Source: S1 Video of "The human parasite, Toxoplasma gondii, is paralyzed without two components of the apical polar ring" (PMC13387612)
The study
The authors identify proteins of the apical polar ring, a ring at the front end of the parasite into which the ends of its cortical microtubules are embedded. They remove these proteins singly or in pairs and test growth, invasion, exit from host cells and related processes.

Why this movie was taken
It is a live assay of induced exit (egress) from host cells (human foreskin fibroblasts in culture). Intracellular parasites are treated with the calcium ionophore A23187 (5 µM), which raises calcium in the parasite. Three columns: WT (RHΔku80 parental), kinAapr9 DKO (lacking both KinesinA and APR9), and DKO:mE-APR9 Comp (the double knockout with mEmerald-tagged APR9 put back). Top row: DIC with DAPI overlaid in cyan; bottom row: DAPI alone. DAPI, a DNA dye that cannot cross intact membranes, was in the medium from the start; labelling of a host nucleus reports that the host cell has become permeable. The first frame is marked Pre-A23187; later frames carry a min:s clock, reading 05:30 at the end. Playback 12 frames/s. Scale bar 5 µm.

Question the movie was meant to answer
How do the parasites and their host cells in each line respond to the ionophore over time, in movement and in host-cell permeability?

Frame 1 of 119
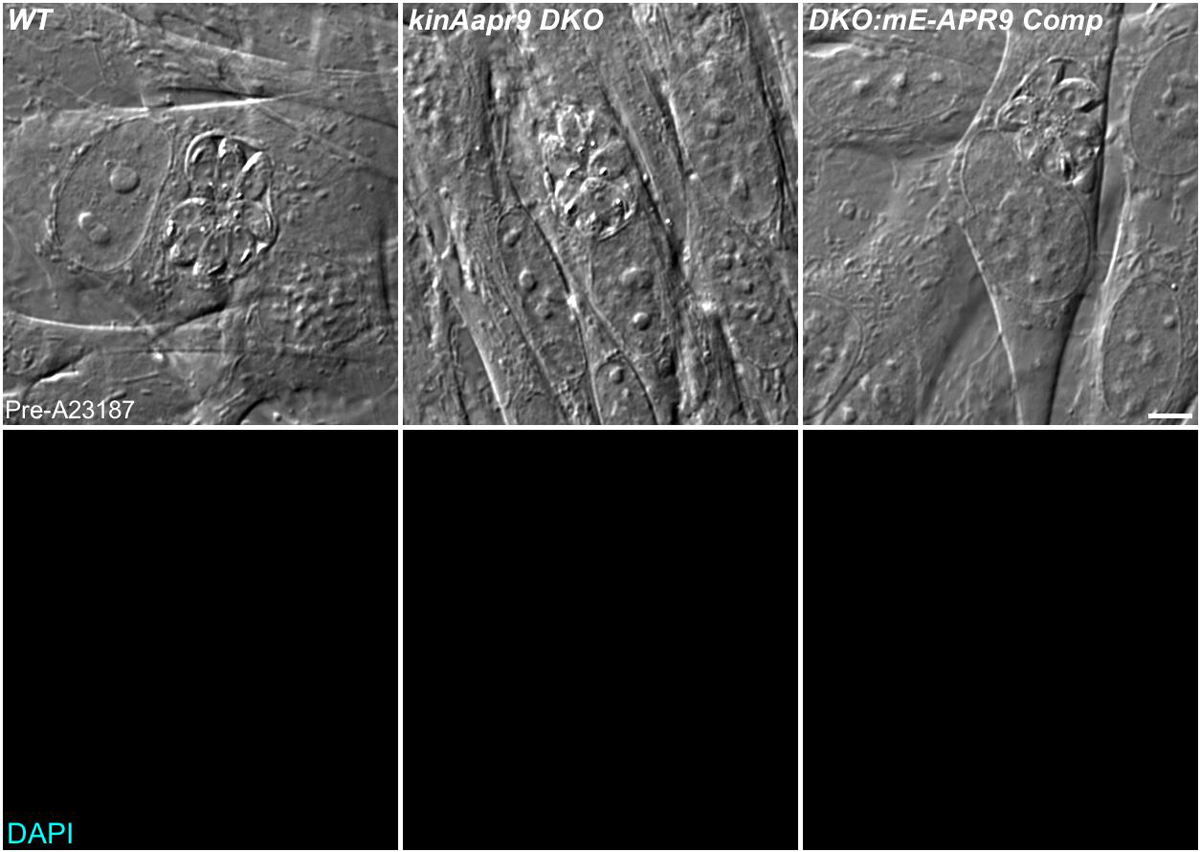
Each fibroblast at the centre of a panel carries *Toxoplasma* tachyzoites that have multiplied inside a parasitophorous vacuole, the membrane compartment separating them from host cytoplasm. From other work, rising parasite calcium normally triggers two linked outputs: micronemes secrete at the apical end, releasing adhesins and the perforin-like protein PLP1, which helps permeabilise the vacuole and host membranes, and the actomyosin motor starts driving motility. The apical polar ring anchors the cortical microtubules at that same end, so losing KinesinA and APR9 could impair secretion, motility or both. A23187 bypasses the upstream signals, and DAPI separates the outputs: host nuclear labelling reports membrane breach, while parasite movement is read from DIC.

Before ionophore, all three lines are intracellular and intact. Wild-type and complemented parasites sit in compact rosettes beside a large host nucleus, and the double knockout has also replicated, in a somewhat longer, less regular cluster; one vacuole cannot show whether that reflects the mutation. No host nucleus carries DAPI although the dye is already in the medium, so the fibroblast plasma membranes are still excluding it. The parasites' nuclei are unlabelled too, as expected behind those membranes. Any later host labelling can therefore be timed against this dark baseline.

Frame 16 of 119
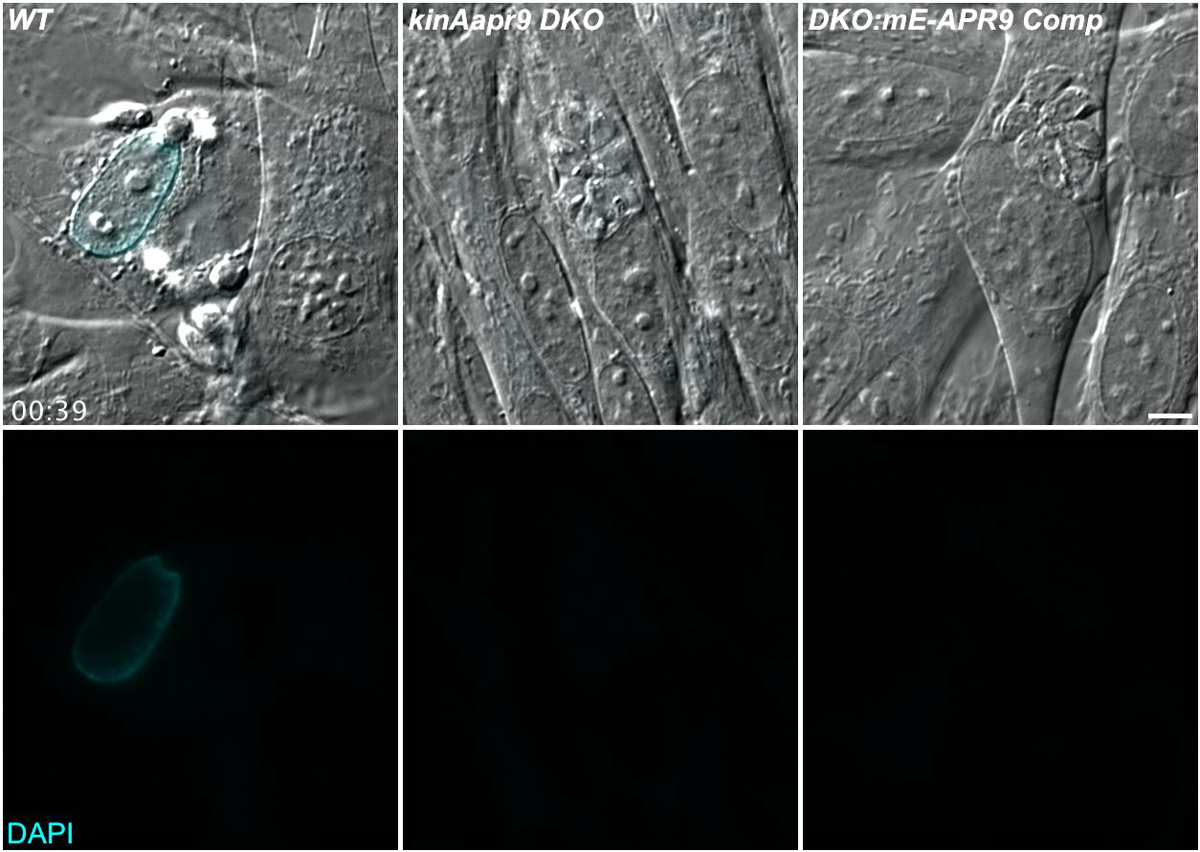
Wild-type parasites have gone from a resting rosette to active egress in under 40 seconds. The rosette holds through 00:14, loosens from about 00:16, and by 00:25 its members are moving apart toward opposite sides of the host cell, leaving the former vacuole space largely empty by 00:31. Such fast dispersal fits calcium-triggered motility.

The host membrane fails at almost the same time: DAPI traces the infected cell's nucleus very faintly from about 00:19, first along the side facing the vacuole, outlines all of it by 00:22–00:25 and strengthens through 00:39, as dye probably binds peripheral chromatin on entry. That nucleus also narrows, while the adjacent one stays unlabelled, so the breach is confined to the infected host. PLP1 and mechanical rupture by moving parasites could both contribute; this timing does not separate them.

The double knockout and complemented parasites remain clustered beside unlabelled host nuclei. Because the complemented line has not responded either, the knockout's silence cannot yet be called a defect.

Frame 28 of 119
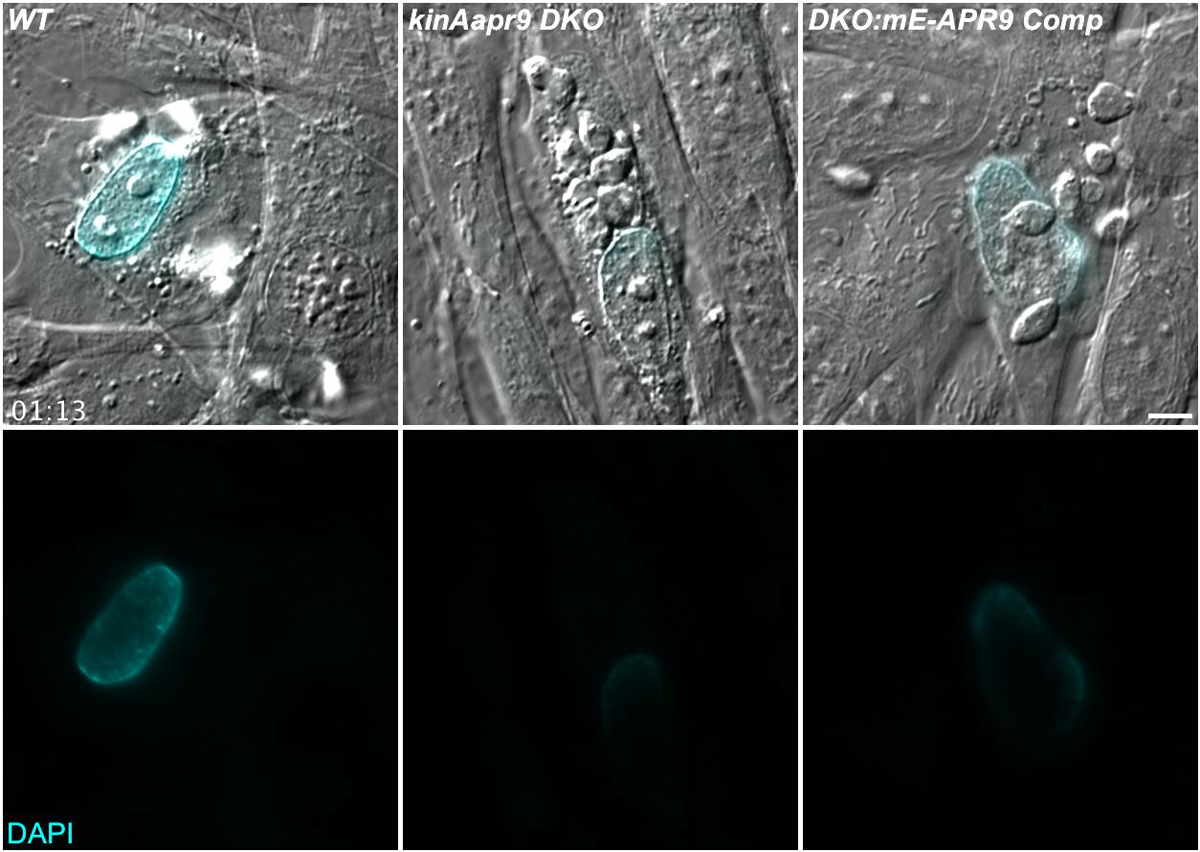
The complemented and double-knockout vacuoles have both responded, and their hosts were breached within about five seconds of each other, but the parasites behave differently. Complemented parasites stir at 00:45 and the first is out beside its host by 00:48, just as DAPI begins to outline the nucleus. By about 00:59 they have scattered; one travels away from the host and another glides across its nucleus, so motility and membrane breach are nearly simultaneous, as in wild type but about 25 s later.

In the knockout, the host turns granular from about 00:48 and a faint DAPI arc appears at the parasite-facing end of its nucleus by 00:50–00:53; it looks sharp only from 01:07 because the focus changed then. The host membrane can therefore be breached without KinesinA and APR9. In other work, A23187 permeabilised cells holding actin-blocked parasites, but not cells holding parasites without PLP1 (PMC4223073), so PLP1 secretion is a probable cause here. Most knockout parasites swell apart into plump bodies yet stay in a column. One is an exception: its leading end advances about 4 µm from the cluster toward the host's tip between 00:50 and 01:04, and by 01:07–01:13 its body is pinched in two as it squeezes through a narrow opening. Force from the parasite or pressure from the contracting host could drive it.

Wild-type host DAPI intensifies, and one parasite has moved well clear, its body curving, while others linger near the nucleus.

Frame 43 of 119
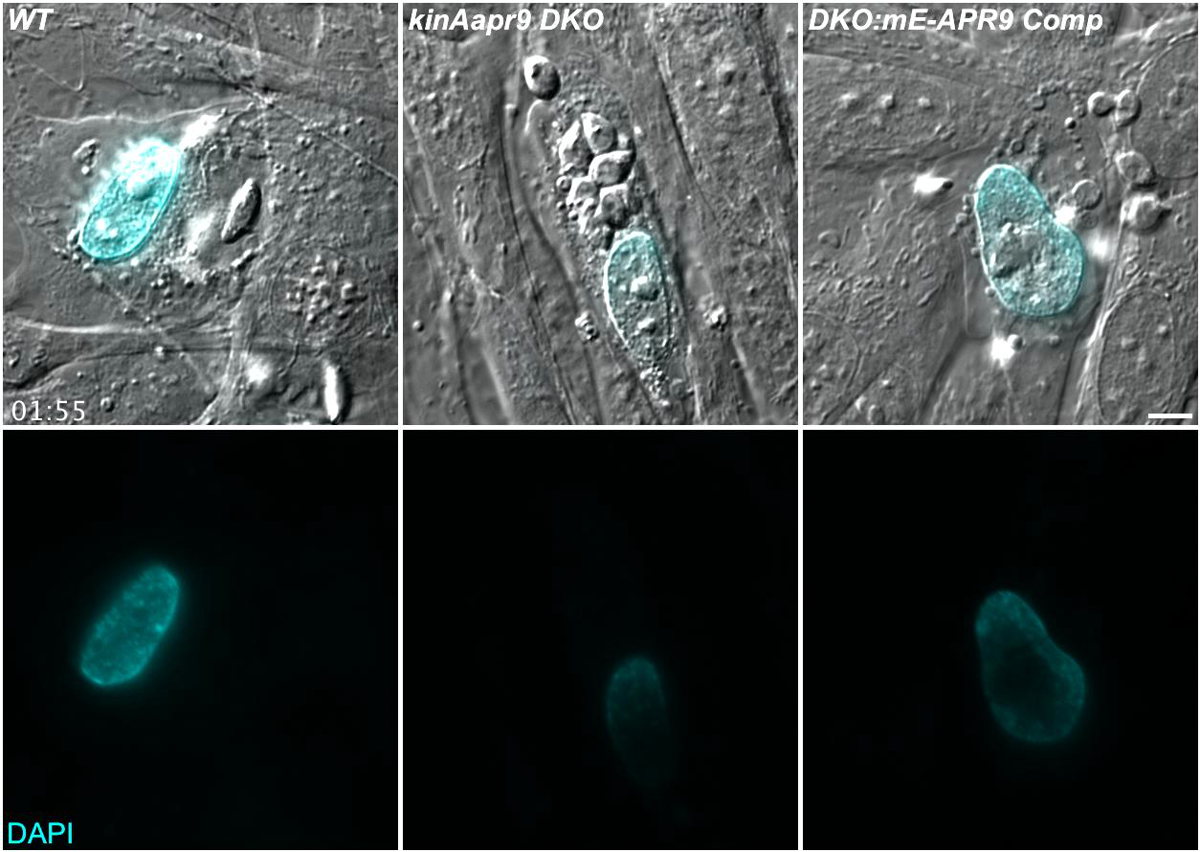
Complemented parasites have gone beyond exit: several are now entering the neighbouring fibroblast. Three at its border each narrow to a waist while the part outside shrinks and the part inside grows. Two finish within about 25 s, by 01:38; the third is still joined to a rounded remnant outside at 01:55. A travelling constriction is the usual sign of a tachyzoite passing through the moving junction (PMC6893294), so this is probably invasion. The parasite that had travelled farthest turns back toward its host.

Motility and membrane breach have largely come apart in the double knockout. The one parasite that was squeezing out finishes by about 01:24 and lies as a rounded body at the host's edge, where it stops. About a minute after the breach the others still sit in their column, shifting only slightly. Brief movement is therefore possible without KinesinA and APR9, or host contraction pushed that parasite out, but it is not sustained. The knockout's host nucleus, now labelled almost to its far end, is dimmer than the wild-type one was at a similar delay, but so is the complemented one, so slow labelling alone does not mark the mutant.

Wild-type parasites stay motile: a crescent-shaped one emerges beside the host nucleus from 01:38 and turns upright within about 15 s, and another ends up over the nucleus. Complemented host DAPI strengthens markedly.

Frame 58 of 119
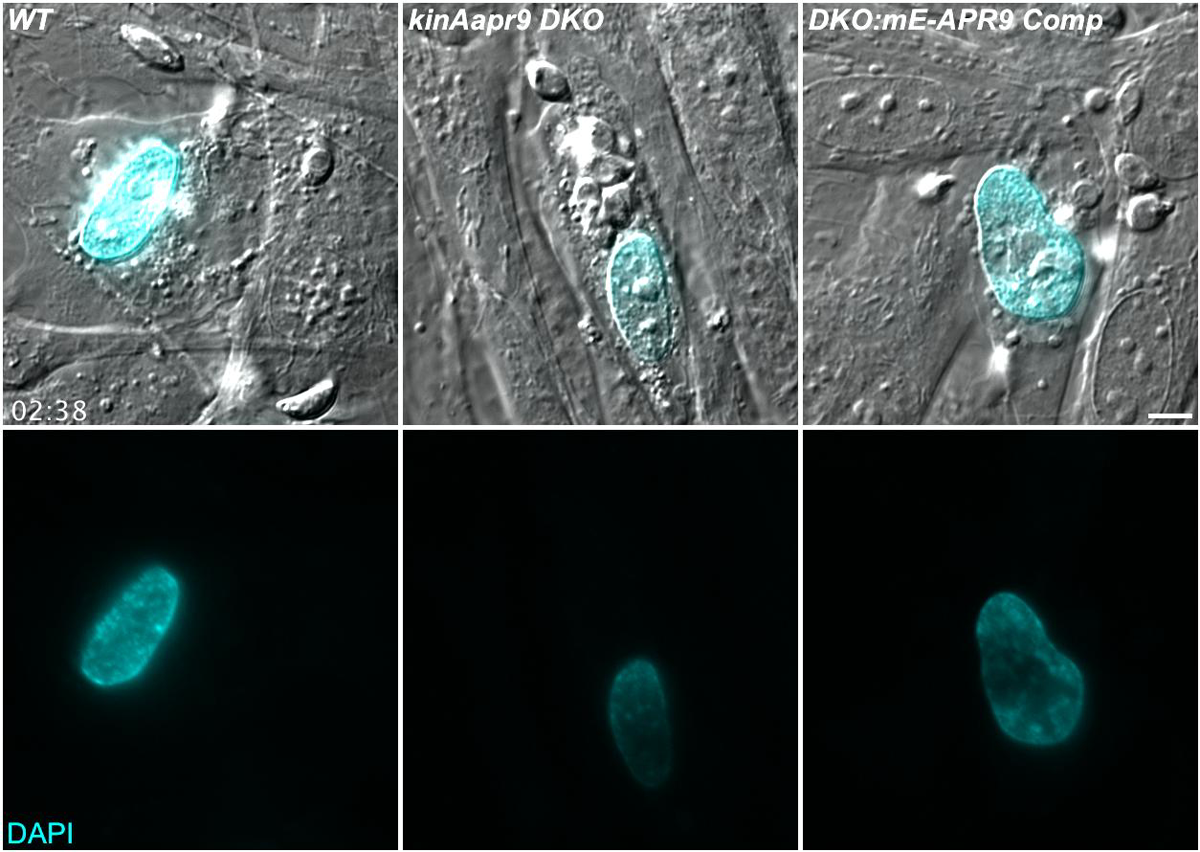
Wild-type parasites still generate force two minutes after their host was breached, and one uses it to enter another cell. The crescent-shaped parasite beside the host swings sideways by 02:09 and stops; from about 02:18 a small lobe grows ahead of it, a waist passes back along its body, and by 02:38 the part behind has been drawn in, leaving a compact body. This 20 s passage is probably invasion of the neighbouring fibroblast through a moving junction, like the complemented parasites' entry. Another parasite appears at the edge of the labelled nucleus at 02:18–02:24, stands clear of it by 02:29 and has glided well away by 02:38, so dispersal from this host is staggered. A further parasite curves and pivots with little travel.

In the double knockout, about 105 s after breach, the parasites still occupy their column. Some now tilt or rise out of focus, and the one that had reached the host's edge reorients in place. Some residual motility is therefore possible, but no second parasite leaves; settling of the collapsing host could look similar. Its host nucleus takes up more DAPI and nearly doubles in signal, though more slowly in absolute terms than the other two.

Most visible complemented parasites, including those in the neighbouring cell, move little, while DAPI fills their host nucleus in brighter patches, probably as dye reaches interior chromatin.

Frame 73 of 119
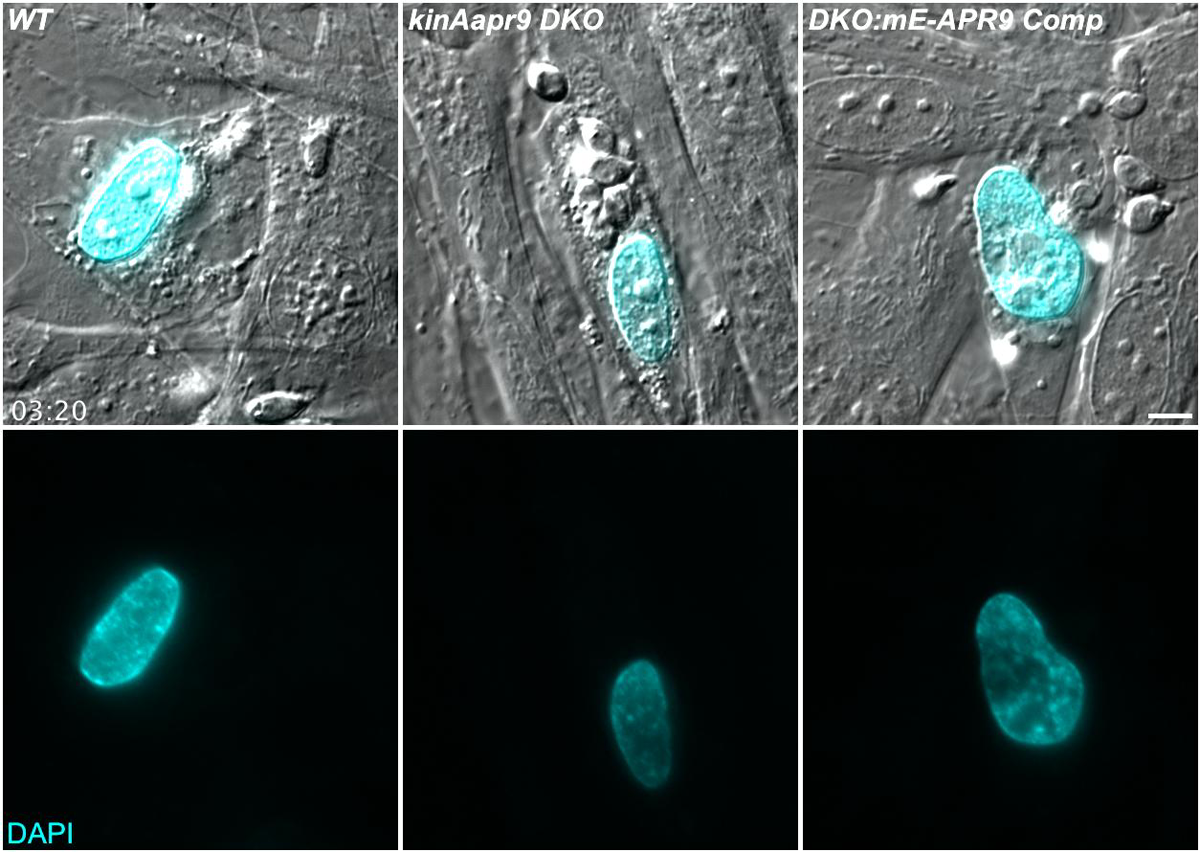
Wild-type parasites are still motile three minutes after their host was breached. The one that had glided clear turns at 02:41 and has left the field by 02:52. The one that had passed into the neighbouring cell changes from a compact to an elongated profile by 02:52 and then barely moves, as expected of a parasite settled in a new vacuole. A curved parasite farther off swings round and creeps only a short way, and out-of-focus ones above the host keep changing position. The nearest neighbouring nucleus stays unlabelled, so entry, if into that cell, has not measurably permeabilised it. A very faint DAPI signal does grow at the field's edge beyond dispersed parasites, perhaps another leaky cell.

In the double knockout, nearly two and a half minutes after breach, the column persists with only small shifts, and the parasite at the host's edge stays in place. Its host nucleus almost doubles its DAPI signal again, so dye access is not what holds them; weak motility, or a failure to convert it into travel, remains likelier.

In the complemented panel another parasite comes into view along the neighbouring cell's border and, between 02:43 and 03:09, a waist passes along its body, probably one more entry; its home vacuole was not seen. The other complemented parasites reposition only modestly, and DAPI brightens their host's chromatin patches.

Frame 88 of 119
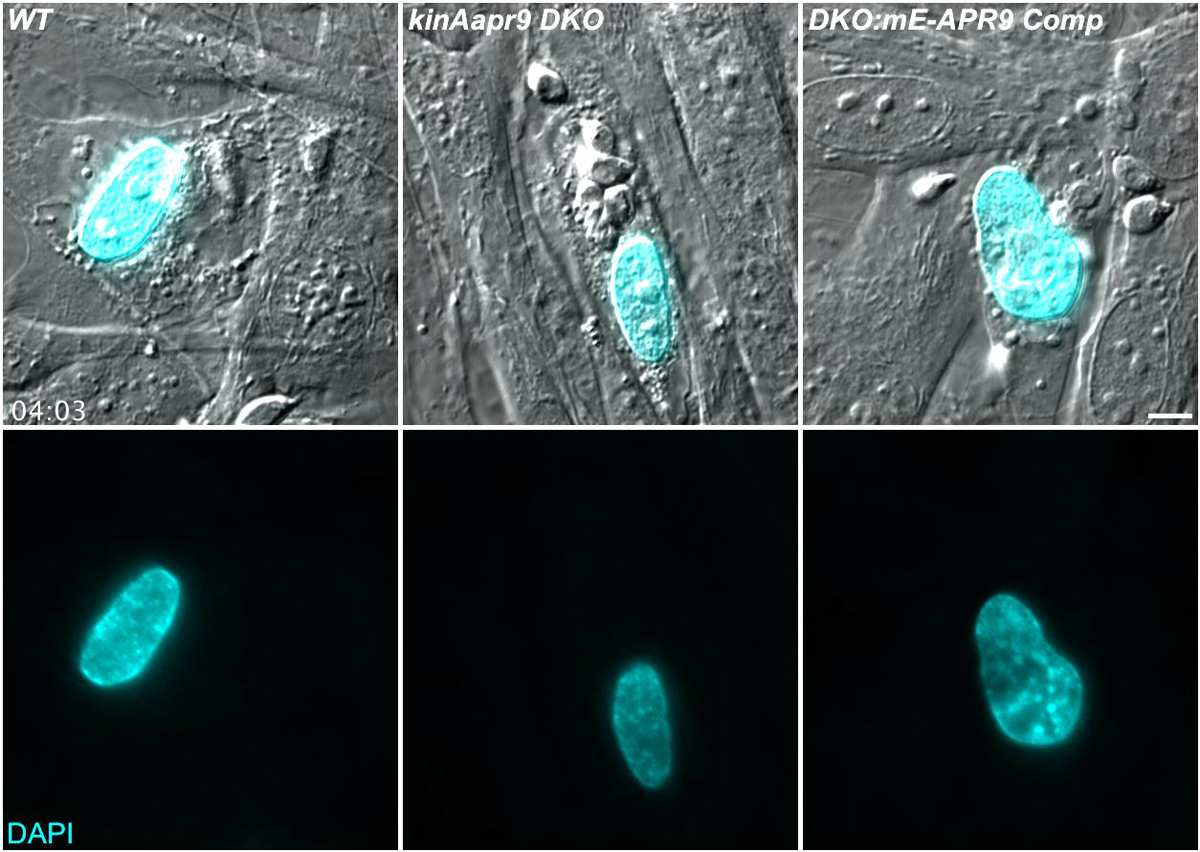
Wild-type parasites keep producing bouts of motility more than three and a half minutes after their host was breached. The one above the host's edge contracts to a compact profile by 03:34, as if standing on one end, then lies down as an elongated body beside the nucleus from about 03:48. Another stays upright near the host until 03:48, then leaves the field between 03:54 and 04:03, while the curved parasite farther off moves to the field's edge by 03:29 and stays there. The parasite that entered the neighbouring cell does not move. Long pauses broken by quick moves suggest intermittent gliding rather than drift, which would carry neighbours together.

Double-knockout parasites, now about three minutes after breach, remain in their column with only slight shifts, and the one at the host's edge goes no farther. Their host nucleus gains about half as much DAPI signal again, the largest relative rise of the three, while the wild-type nucleus is slowing, probably as dye approaches binding equilibrium. The knockout's host is catching up, so its breach is lasting rather than resealed.

Complemented parasites mostly hold position; one out-of-focus parasite beside the host nucleus changes posture and place slightly, and one inside the neighbouring cell turns. Brightening chromatin patches show that dye is still accumulating there.

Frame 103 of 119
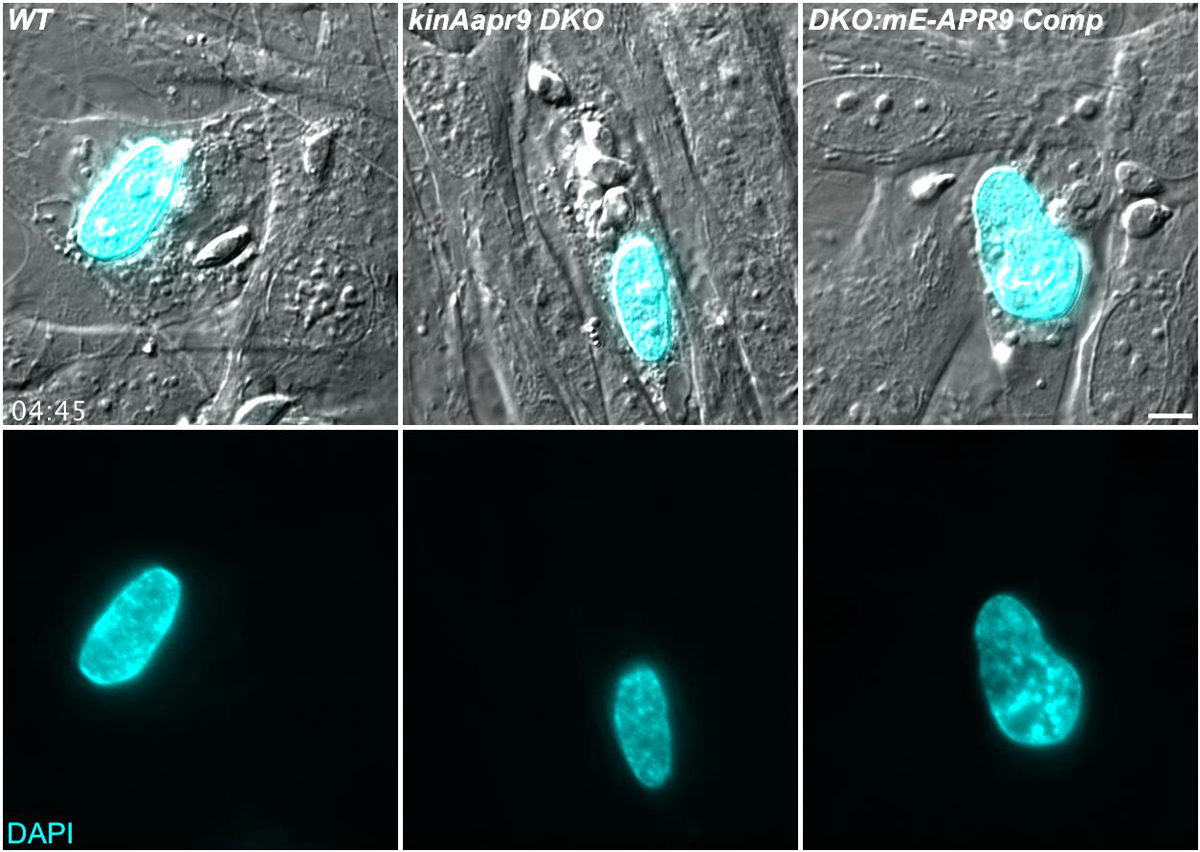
Wild-type motility still converts into travel more than four minutes after the host was breached. The elongated parasite beside the labelled nucleus sharpens into focus by 04:17, bends into a crescent at 04:22, and by 04:31 has moved along an arc of roughly a body length or more. It then slows and swings to lie more obliquely by 04:45. Bending, advancing and turning together fit curved gliding, with the actomyosin motor probably gaining traction as the parasite settles onto a surface. Passive drift is unlikely because the parasite that entered the neighbouring cell stays in place.

The double-knockout parasites remain in their column almost four minutes after breach, with no comparable bout and the one at the host's edge still there. Their host nucleus nevertheless gains more than a third in DAPI signal, faster than either other nucleus, so immobility is not explained by a small or closing breach.

Complemented parasites also largely hold position, several of them apparently inside the neighbouring cell, so immobility this late is not specific to the knockout; its distinguishing features are the missing group dispersal and the absence of entry into other cells. The brief softening of the complemented nucleus at 04:22 is defocus, not dye loss.

